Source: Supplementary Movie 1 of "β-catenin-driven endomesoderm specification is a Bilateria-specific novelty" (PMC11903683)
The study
The authors tag the endogenous β-catenin of the sea anemone Nematostella vectensis with superfolder GFP by CRISPR/Cas9 knock-in, and ask what β-catenin signalling does in germ layer specification and in patterning of the main body axis. β-catenin is part of cell contacts and also enters nuclei when Wnt/β-catenin signalling is active.

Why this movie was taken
To follow the tagged protein live in an untreated embryo (example embryo 1). Green is sfGFP-β-catenin; there is no separate nuclear or membrane marker. The embryo is held in 0.7% low-melting agarose. Single panel, spinning disk confocal, 20x objective; each frame is a maximum-intensity projection of 25 planes over 120 µm depth. 91 frames, taken about every 5 min, about 8 h in total, starting at the 32-cell stage and filmed until the onset of gastrulation. No clock, scale bar or axis labels are visible in the two frames checked.

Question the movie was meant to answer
Where in the cells and in which parts of the embryo is β-catenin found, how does this change over time, and how does it relate to the site of gastrulation?

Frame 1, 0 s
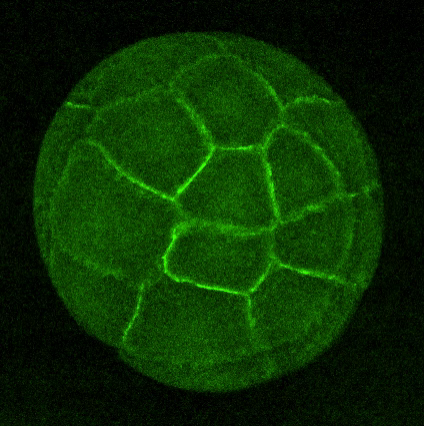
In this cleaving *Nematostella* embryo, β-catenin is mainly at contacts between blastomeres, with no clear sign yet of nuclear entry in any region. β-catenin has two jobs: it links cadherins to actin through α-catenin at junctions, and it acts with TCF in nuclei to control transcription. In animals generally, a destruction complex containing Axin, APC and GSK3β keeps the free pool low; when that complex is inhibited, for example by Wnt signalling, β-catenin accumulates and enters nuclei. Because the knock-in tags the endogenous protein, both pools can be followed in one embryo.

At the 32-cell stage, the dozen or so large blastomeres in view are outlined by sfGFP-β-catenin where they meet, over a weaker cytoplasmic haze. Broader, softer borders probably belong to contact walls tilted in the projection, rather than to stronger adhesion. No distinct bright nuclei stand out, although a weak nuclear pool could be hidden in the haze. Tagged protein this early is probably largely maternal.

Other work shows that *Nematostella* gastrulates at the animal pole, the future oral end, but nothing here identifies that pole. The movie can test whether nuclear β-catenin appears on one side, and whether that side is the one that gastrulates.

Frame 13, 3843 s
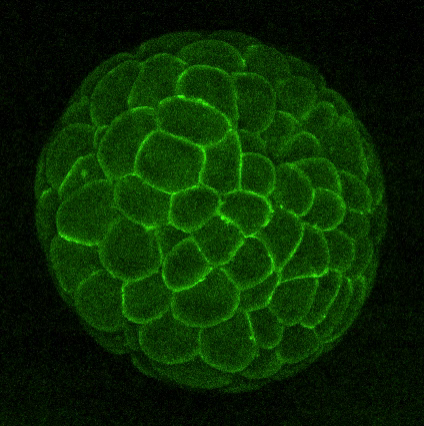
The embryo goes through about two cleavage rounds, probably from 32 to 128 cells, dividing a nearly constant volume into smaller blastomeres of unequal size. Adhesion cycles with division: the blastomeres round up and split, with faint β-catenin on new contacts, then flatten together as sharp junctional lines return (strongest around 1922 and 3523 s). Daughter cells thus rebuild cadherin–catenin contacts each cycle, roughly every 27 min. Mitotic rounding, probably driven by cortical tension, would explain the loosening, and the scalloped surface now suggests another round is starting.

Around 3203 s, faint central spots appear in several flattened cells, the first hint of nuclear β-catenin, and they are clearest at 3523 s. By now most have vanished as the cells round, as expected if nuclear envelopes break down and release the protein; one small cell that has not rounded still keeps its spot. Centrosomal β-catenin, known in other animals, is an alternative without a nuclear marker. The clearest spots all lie in the half with the larger blastomeres, which hints at a signalling side, but they are too few and weak to define it.

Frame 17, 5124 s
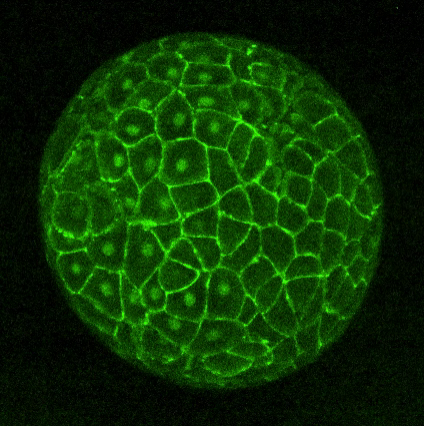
Β-catenin signalling now looks asymmetric: after another cleavage, β-catenin builds up in nuclei of the larger blastomeres on one side, but not in most smaller cells opposite. The cells divide between 3843 and 4484 s. As daughters re-flatten and rebuild junctions, faint central spots appear at 4484 s and brighten over about ten minutes. This fits import as nuclear envelopes re-form, probably with the destruction complex inhibited in these cells. The broad, round spots, usually one per cell, make nuclei far likelier than the centrosomes I raised earlier.

Junctions are equally sharp in both regions, so adhesion alone does not set the nuclear difference. Cells without spots probably keep degrading their free β-catenin, although differences in cell-cycle phase or nuclear depth could exaggerate the contrast. The border appears fairly abrupt, within one or two cells. Whether it persists through the next division, and which side will gastrulate, remains open.

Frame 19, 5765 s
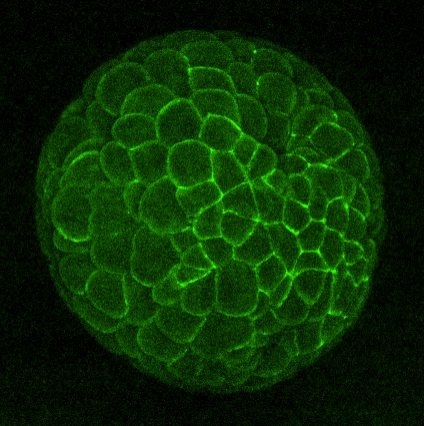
The larger blastomeres of the signalling side enter mitosis, and β-catenin leaves their nuclei. Most nuclear spots are gone by 5444 s, with only a few fading ones left, and none stand out by 5765 s. The same cells bulge as the spots fade and are nearly spherical by 5765 s, their junctional lines fainter, but few if any have split. Nuclear envelope breakdown probably releases the protein into the cytoplasm; dilution alone could erase the spots, so this need not mean that signalling has stopped.

The smaller cells opposite stay mostly flat, with sharp junctions, so division is not synchronous across the embryo; some near the border look squeezed by their rounding neighbours. They remain largely without spots while apparently still in interphase, which weakens cell-cycle phase as the sole explanation for the asymmetry, although they could still accumulate β-catenin later. The key test is whether daughters of the previously positive cells refill their nuclei.

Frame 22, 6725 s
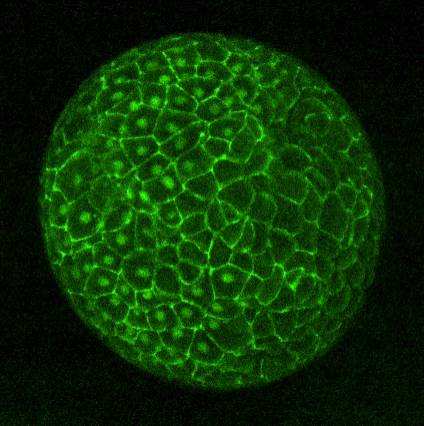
The daughters of the signalling-side blastomeres refill their nuclei with β-catenin, so the asymmetry survives a division. Small, faint spots appear in a few of these cells by 6085 s, while their contacts are still weak. By 6405 s spots are widespread, and by 6725 s dozens of nuclei are broader and brighter as the cells flatten and rebuild sharp junctions. This again fits import into re-forming, swelling nuclei. Refilling within about ten minutes suggests that the cells keep their stabilised pool, or their inhibited destruction complex, through mitosis; this movie cannot separate the two.

The opposite side lags. Its cells lose their sharp junctions and several round after 6085 s, so division seems to sweep from the signalling side across the embryo. They remain without spots, but many may now be in or just out of mitosis, so their earlier interphase is the better evidence. At the border, positive and negative cells intermix, making it less abrupt than I described; delayed division could explain some gaps. The gastrulation site is still unknown.

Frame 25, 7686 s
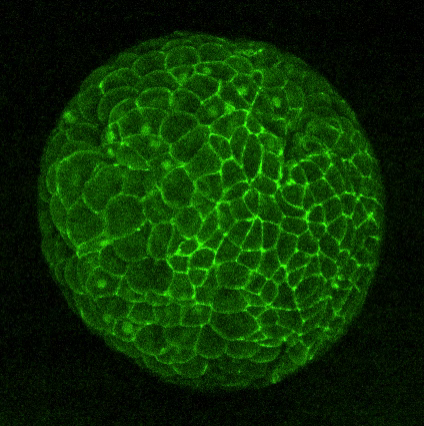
The signalling side goes through a second clear cycle of nuclear filling and release, while the opposite side passes through another interphase without filling. On the signalling side, nuclear β-catenin peaks around 7046 s. It then disappears patchily from 7366 s as cells round, until only scattered nuclei remain at 7686 s, mostly in cells that have not yet rounded. Release at nuclear envelope breakdown explains this better than fading Wnt signalling. The two losses are about 32 min apart, against roughly 27 min for the earlier rounds, so the cell cycle is probably lengthening, although frames five minutes apart make the difference small.

The opposite cells have meanwhile divided into smaller daughters, which flatten and rebuild sharp junctions by 7366–7686 s, yet most show no spots. Their machinery probably still degrades free β-catenin, making cell-cycle phase a poor explanation for the asymmetry. Near the border, many small cells also stayed negative beside positive neighbours at 7046 s, so delayed division does not explain most gaps; cells there seem to respond individually. A short cleft opens among bulging cells at the edge of the negative side by 7686 s; it appears while cells are rounding, so division-linked buckling is likelier than gastrulation.

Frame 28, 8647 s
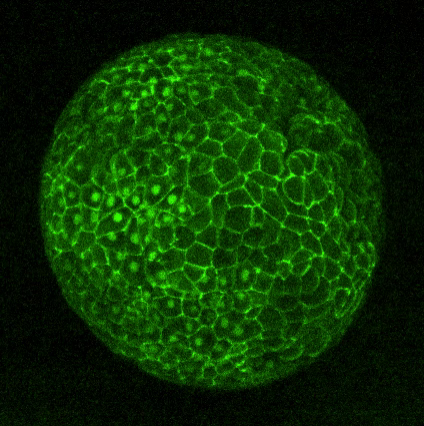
The signalling side fills its nuclei with β-catenin for a third clear time, about 32 min after the last refilling, so the signalling state has now passed through another division. The fill is staggered: by 8006 s spots appear in one patch of daughter cells while many neighbours are still rounded, and by 8647 s they extend into the cells on either side of it. The first patch now has the brightest nuclei, partly because it has had longest to import the protein. Stronger stabilisation there is possible too, but cell-cycle timing and signalling strength cannot yet be separated.

Positive cells flatten and rebuild sharp junctions as their nuclei brighten, so β-catenin supplies both pools at once. The opposite cells remain without spots through most of this interval, and by 8647 s some bulge with softer contacts, probably entering their next, lagging mitosis. At the border, isolated positive cells still sit among negative ones. The cleft at the edge of the negative side persists, and by 8647 s it is a groove with a sharp, overhanging rim of cells; the epithelium elsewhere shows no deep fold.

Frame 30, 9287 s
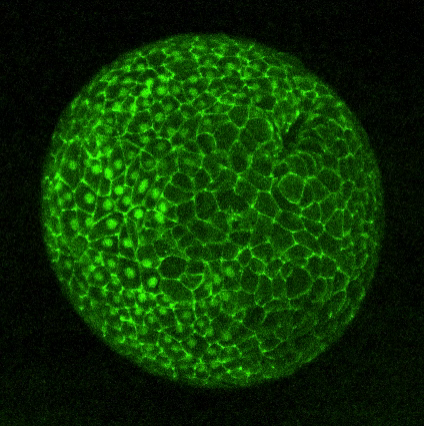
The signalling side is now in a broad shared interphase, and its late-dividing cells catch up. By 8967 s, and more fully by 9287 s, nuclei in the flanking regions also fill with β-catenin, so nuclear signal forms a nearly continuous domain. Much of the earlier patchiness therefore came from division timing, although the first patch still has the brightest nuclei and may stabilise more β-catenin. That patch has kept its nuclei filled for over 20 minutes, with no clear release yet, so interphase is probably lengthening.

The opposite cells stay negative. Many near the border round, with weaker contacts, while those farther away flatten again, probably after dividing.

The groove at the edge of the negative side is a narrow slit between bulging cells by 9287 s. *Nematostella* blastulae are known to fold in and out transiently with their division cycles, which is likelier here than gastrulation. If so, the slit should reopen.

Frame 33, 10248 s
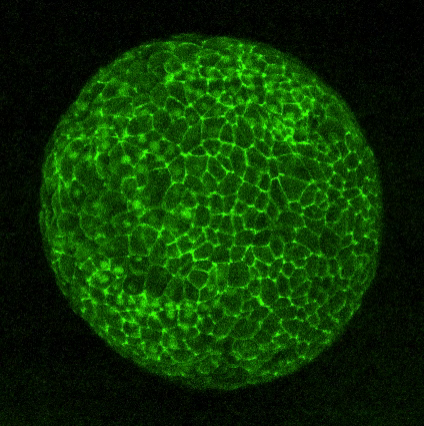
The signalling side goes through its third release of nuclear β-catenin. The loss starts at 9608 s in the patch that filled first, as its cells round and their junctions soften. By 10248 s that patch has few clear nuclei, while later-filling cells on both flanks still hold theirs. Loss thus follows the order of filling, as expected if nuclear envelopes break down in each cell's own division schedule. This release begins about 37 min after the last, so the cycle is still lengthening. A few small, faint spots among the rounded cells could be early refilling or leftover protein.

The opposite cells have divided and flattened, with sharp β-catenin junctions and no spots, so they pass through yet another interphase without stabilising a visible nuclear pool.

The slit widens into a pit at 9608–9928 s, then closes by 10248 s, leaving a cluster of small, tightly packed cells with bright contacts. Its disappearance as neighbours flatten supports a transient, division-linked fold over gastrulation.

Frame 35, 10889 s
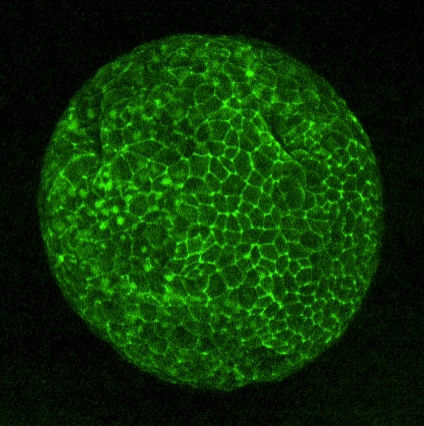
The signalling side begins a fourth nuclear filling, with β-catenin returning first to daughters in the patch that led before. Small spots multiply there by 10568 s and become a cluster of bright, compact nuclei by 10889 s, so the faint spots at 10248 s were probably early refilling. The last filling began about 37–43 min ago, so the cycle is still lengthening. One later-filling flank does the reverse: most of its nuclear spots are gone by 10889 s as its cells round and their contacts soften.

Opposite, most cells remain flat, sharply joined and without spots, although some near the fold now bulge.

The negative-side fold reopens as a slit by 10889 s close to where it closed, and a second crease has opened on the signalling side since 10568 s. Recurrent folding in both domains fits division-linked buckling, probably as rounding cells weaken the epithelium's hold on its shape, better than gastrulation. The repeated location suggests a local weak point.

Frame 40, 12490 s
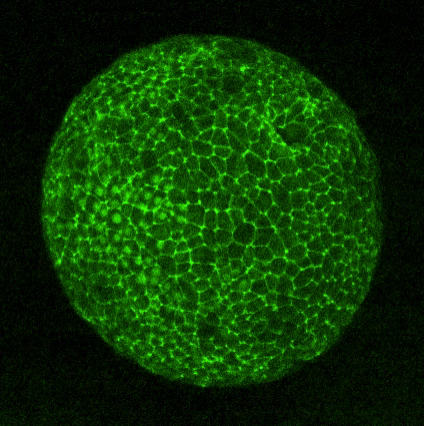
The embryo settles into a longer, less synchronous interphase, and the signalling side keeps β-catenin in its nuclei while its cells remain flat. The leading patch fills further, joined by a cluster near the border by 11529 s, and most of its nuclei broaden by 12170 s. They have now held signal for over 30 minutes, against roughly 27 last time, so the cycle is probably still lengthening. By 12490 s they look fainter without a wave of rounding, unlike earlier releases; dilution in swelling nuclei or less stabilisation could explain this, while bleaching is unlikely because the junctions stay as bright.

Cells on the flanks gain spots, but these become weak as their junctions sharpen. Nuclear β-catenin is thus strongest in the original patch, favouring a graded signal there over timing alone. Opposite cells stay negative. Isolated, rounded cells among flat neighbours suggest individual mitoses.

The signalling-side crease flattens out and the opposite slit shrinks to a notch, again fitting transient folding rather than gastrulation.

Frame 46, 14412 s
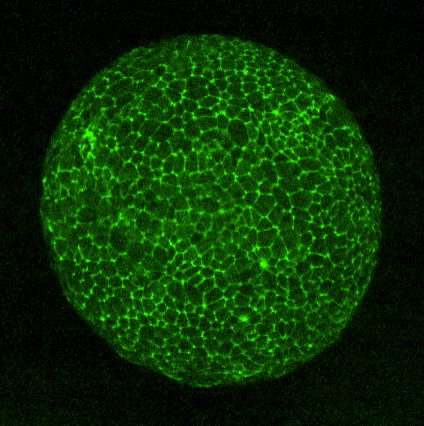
The signalling side loses visible nuclear β-catenin without the wave of rounding that accompanied earlier releases. Spots fade over about 15 minutes until, by 13451–13771 s, little remains but haze, and no clear refilling follows by 14412 s. Most cells stay flat with sharp junctions; only scattered dark, rounded cells suggest individual mitoses. This points to a real fall in the nuclear pool, perhaps because destruction-complex activity recovers. The bright junctions make bleaching alone unlikely, but asynchronous divisions or nuclei moving deeper as the epithelium matures could contribute. Losing the nuclear pool while junctions persist shows that the two are regulated separately.

The negative-side notch closes by about 13451 s, leaving small cells with dense contacts. On the signalling side, another tight cluster brightens around a small gap. Apical constriction, a healing fold or cells leaving the sheet could explain such clusters. Isolated bright foci among the flat cells may be extruding cells. Neither cluster invaginates, so the gastrulation site remains open.

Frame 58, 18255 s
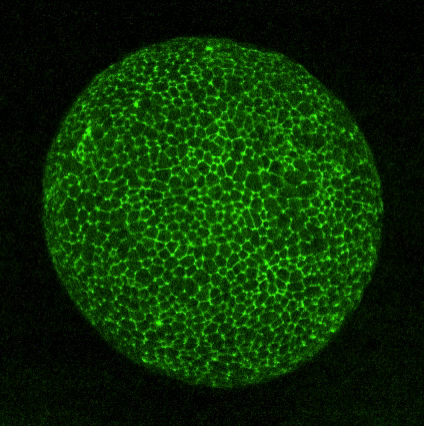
The embryo matures into a finer, smoother epithelium, and no clear domain of nuclear β-catenin returns. Over about an hour, cells across both former domains become smaller and more numerous, by roughly a third in the visible face, without a shared wave of rounding. Division therefore continues but is now slower and poorly synchronised, and not every cell has divided. Most keep sharp β-catenin contacts, with only scattered dark, rounded cells. Because smaller daughters show no lasting nuclear refilling, the earlier loss looks less like release at mitosis and more like reduced stabilisation. A weak pool in nuclei that now lie deeper could still be hidden. The earlier signal may have left lasting changes in gene expression, which this reporter cannot show.

Near the old negative-side fold, a patch of cells dims around 16974 s and largely recovers by 18255 s, probably through a shallow dip or local divisions. On the signalling side, a small gap is still visible at 15693 s and closes soon after; its bright cluster fades until about 16653 s and then strengthens again. It could be constricting or healing; it is not invaginating. One isolated bright focus fades, compatible with an extruding cell, while another appears at 16013 s and persists. Gastrulation has not visibly begun.

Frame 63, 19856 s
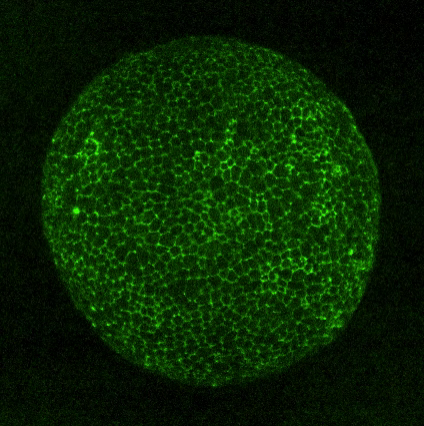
The embryo remains an epithelial sphere held together by β-catenin contacts, with no renewed nuclear domain and no invagination, but its two halves begin to differ again, now at the junctions. Between 18575 and 19536 s, small groups of cells gain brighter, denser contacts, and most of these patches lie on the formerly negative side. Cells there also become smaller, by about 15% in visible area, while those on the former signalling side hardly change. Local constriction would explain both changes; extra divisions could add to it. No shared wave of rounding accompanies this. The continued absence of nuclear refilling strengthens the case that visible signalling fell after cleavage, although weak or deeper nuclear pools remain possible.

On the former signalling side, one cluster loosens from a compact knot into a ring around a cell or small gap between 18255 and 19215 s, and then persists. Relaxing constriction, local rearrangement or cell loss could explain this. The patches are still scattered, so none yet marks a gastrulation site with confidence. A compact bright focus appears by 19536 s and remains, possibly a rounded or extruding cell.

The embryo-wide dimming at 19856 s is abrupt and probably reflects imaging, so it does not by itself show loss of adhesion.

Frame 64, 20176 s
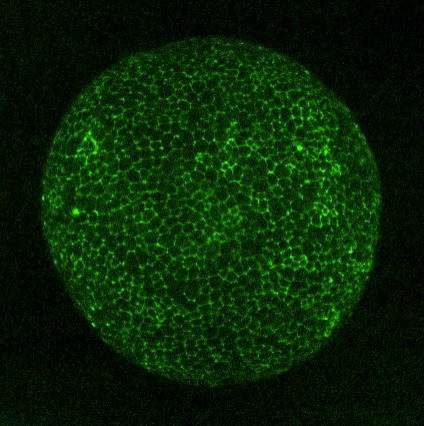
The embryo holds its state over these five minutes: β-catenin remains at the junctions of a continuous epithelium, with no clear nuclear domain and no inward bending. Most cells keep their neighbours, and no group rounds together, so any division is still scattered.

Changes are local. The ring of bright contacts becomes more angular without closing or sinking in, so tension there is probably being rearranged among a few cells rather than starting an invagination. In a separate region with dense contacts, a compact bright focus appears near contacts that were already bright. It could be a small cell rounding up or being extruded, or β-catenin concentrating where several cells meet; one frame cannot decide. The older focus persists, so it is unlikely to be a brief mitotic event.

The overall signal stays low while the junctional mesh remains intact, which supports an imaging cause for the dimming over loss of adhesion.

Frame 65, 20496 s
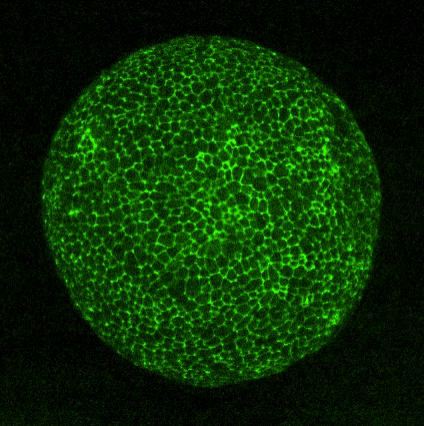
The epithelium keeps its β-catenin-based adhesion and shows no new nuclear domain or invagination. Junctional signal recovers across the whole embryo within one frame, along a mesh that is largely the same as before. Such a uniform rebound confirms that the earlier dimming was mainly an imaging effect, not junctions being lost and rebuilt. Even with the stronger signal, cell interiors stay dark, so any remaining nuclear pool must be weak or deep.

Local remodelling continues. The angular ring becomes a tighter cluster with small meshes, as if its opening were narrowing or being divided by new contacts; constriction, healing or a local division could do this. Both compact foci weaken: the newer one nearly merges into neighbouring contacts, while the older one shrinks and elongates. The newer focus was therefore short-lived, compatible with a brief rounding or a passing concentration of junctional protein. Elsewhere, a patch of small cells with dense, blurred contacts persists; it could be apical constriction or simply tilted walls, but it does not sink in.

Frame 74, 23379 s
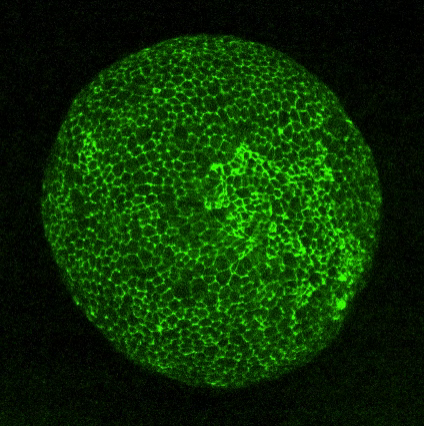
The embryo is now setting apart a domain of the epithelium that probably will gastrulate: a coherent field of cells with small apical faces and strong junctional β-catenin. Scattered bright clusters begin to link by 21777 s. By 22418 s the field is distinct, with a jagged border, and it strengthens through 23379 s while cells outside change little. This fits actomyosin-driven apical constriction, which crowds junctions together and may enrich cadherin–catenin complexes under tension; extra divisions could also make the cells small. Some cells outside the border look stretched toward it, as expected if the domain pulls on its neighbours.

The blurred patch I thought might be tilted walls lies at this border, so early constriction is now likelier. Bright knots also form at the domain's far margin, but no deep pit is visible.

The domain shows no clear nuclear β-catenin and appears to occupy the formerly negative side, although cells were not traced continuously. If so, gastrulation would begin opposite the early signalling side.

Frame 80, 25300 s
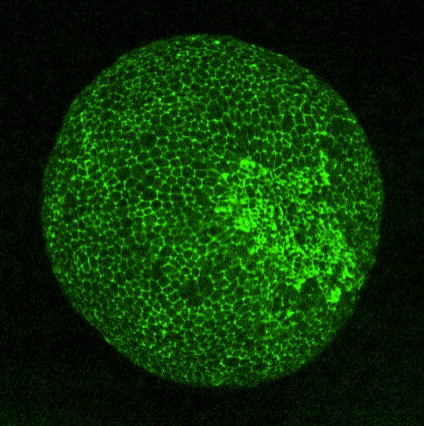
The prospective gastrulation domain contracts as a sheet: its cells keep shrinking their apical faces, pulling their β-catenin junctions into a dense mesh. Constriction is uneven. Border knots tighten first, then after about 24339 s the open meshes between them narrow, and by 25300 s many cells are too small to outline clearly. The margins draw inward and the jagged bays close, while cells outside stay larger with thinner contacts. Such coordinated shrinkage favours apical constriction over extra divisions, which alone should not pull the domain together. Actomyosin pulling on cadherin–catenin junctions is the likely motor; the rising signal may be mostly crowding of existing junctions, with or without fresh recruitment.

Other work shows that *Nematostella* cells constrict their apices before the inner layer invaginates, so this is probably the onset of gastrulation. No deep pit is visible, although the projection could hide a shallow dip. No nuclei fill with β-catenin, supporting an adhesive role here, separate from the earlier nuclear signalling.

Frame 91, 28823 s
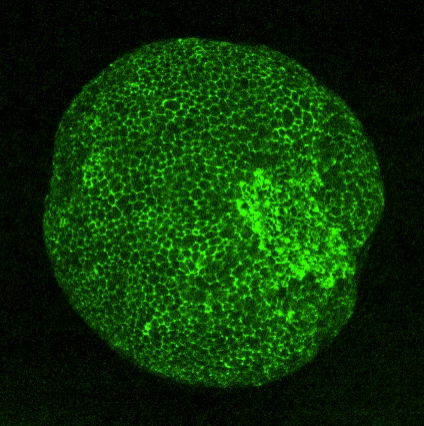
The embryo begins to bend at the constricting domain, the clearest sign yet that gastrulation is starting. From about 25620 s the outline dents at the domain's edge, and by 28823 s the dent is a definite notch between bulging flanks, about 3% of the embryo's diameter deep. It has lasted over 50 minutes. Some cleavage-stage folds also stayed open for more than half an hour, so the stronger contrast is that this notch deepens beside small, constricting apices with no wave of mitotic rounding. Shrinking apices probably drive it by wedging the sheet inward; in *Nematostella*, apical constriction into bottle cells is known to buckle the animal-pole epithelium at the start of gastrulation (PMC3035026).

The domain also becomes more compact. Its jagged margin away from the notch draws in throughout the interval, by about 5% of the embryo's diameter, forming a smoother band of dense β-catenin junctions, perhaps under shared tension or tilted where the sheet begins to curve. Outside cells keep larger apices. The notch is shallow and the projection hides depth, so internalisation is not shown.

A bright crease far from the domain sharpens by 26902 s, then spreads out, and a slight dent appears in the outline near it at the end; this is probably passive buckling.

No nuclei visibly fill. Together with the earlier asymmetry, this favours gastrulation opposite the nuclear β-catenin side, with β-catenin at the gastrulation site mainly in junctions.

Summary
Β-catenin serves two separately regulated pools in this embryo. At junctions it joins blastomeres from the 32-cell stage onward, its contacts weakening as cells round for division and sharpening as daughters flatten, at first about every 27 min. Faint nuclear spots appear around 3203–3523 s, already in the half with the larger blastomeres. From 4484–5124 s, larger cells on that side clearly fill their nuclei, while most smaller cells opposite do not. The signalling side empties its nuclei at mitosis and refills them afterwards, with clear emptying around 5444, 7366 and 9608 s and intervals lengthening from about 32 to 37 min. Transient folds open and close from about 7686 s. After a longer filling, visible nuclear signal fades by about 13451–14412 s without a wave of rounding and does not clearly return.

The embryo then becomes a fine epithelium. From about 18575–19536 s, patches of small apices and dense junctional β-catenin gather mostly on the formerly negative side; they link into one domain by about 22418 s. It compacts, and from about 25620 s a notch forms and deepens at its edge. Actomyosin probably drives this constriction. Gastrulation appears to begin, but internalisation is not shown.

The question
The movie answers partly. Where and when β-catenin is found is fairly clear: it is at cell contacts throughout, and in nuclei of one side during cleavage (5124, 7046, 9287 and 10889 s), before the visible nuclear signal is lost by 14412 s. The relation to gastrulation is a strong inference: the constricting domain (23379–28823 s) forms in the formerly negative half, away from the nuclear side, and is rich in junctional but not visibly nuclear β-catenin. A second untreated embryo filmed in the same way shows the same arrangement, and other work describes the future mesoderm at the animal pole as lacking nuclear β-catenin (PMC12381260). Cells were not traced continuously, there is no nuclear or axis marker, and the projection hides depth. This movie shows an association; it cannot by itself show whether signalling must be absent for gastrulation. A GSK3β-inhibited embryo, which fills nuclei across its visible face and forms no such domain there within 9 h, points that way.

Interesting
1. Signalling-side daughters repeatedly refill their nuclei after division. The stabilised state may be inherited, or external Wnt may keep renewing it. Refilling is quite certain; its cause is unknown. A nuclear marker, photoconverted β-catenin and acute Wnt-secretion block at mitosis could separate these.

2. Nuclear β-catenin fades well before constriction begins, without synchronous rounding. An early signalling window might set fates that persist as gene expression. I am moderately sure, because deeper nuclei could be missed, although nuclei stay visible in the GSK3β-inhibited embryo to the end of its movie. Light-sheet imaging with a nuclear marker would test the loss, and timed inhibition or activation would test the window.

3. Junctional β-catenin becomes dense where apices shrink. Cells may recruit cadherin–catenin complexes under tension, or simply crowd existing ones. The density is clear; recruitment is uncertain. Signal per junction length, measured in three dimensions with a membrane marker, before and after myosin inhibition or laser cuts, would distinguish them.

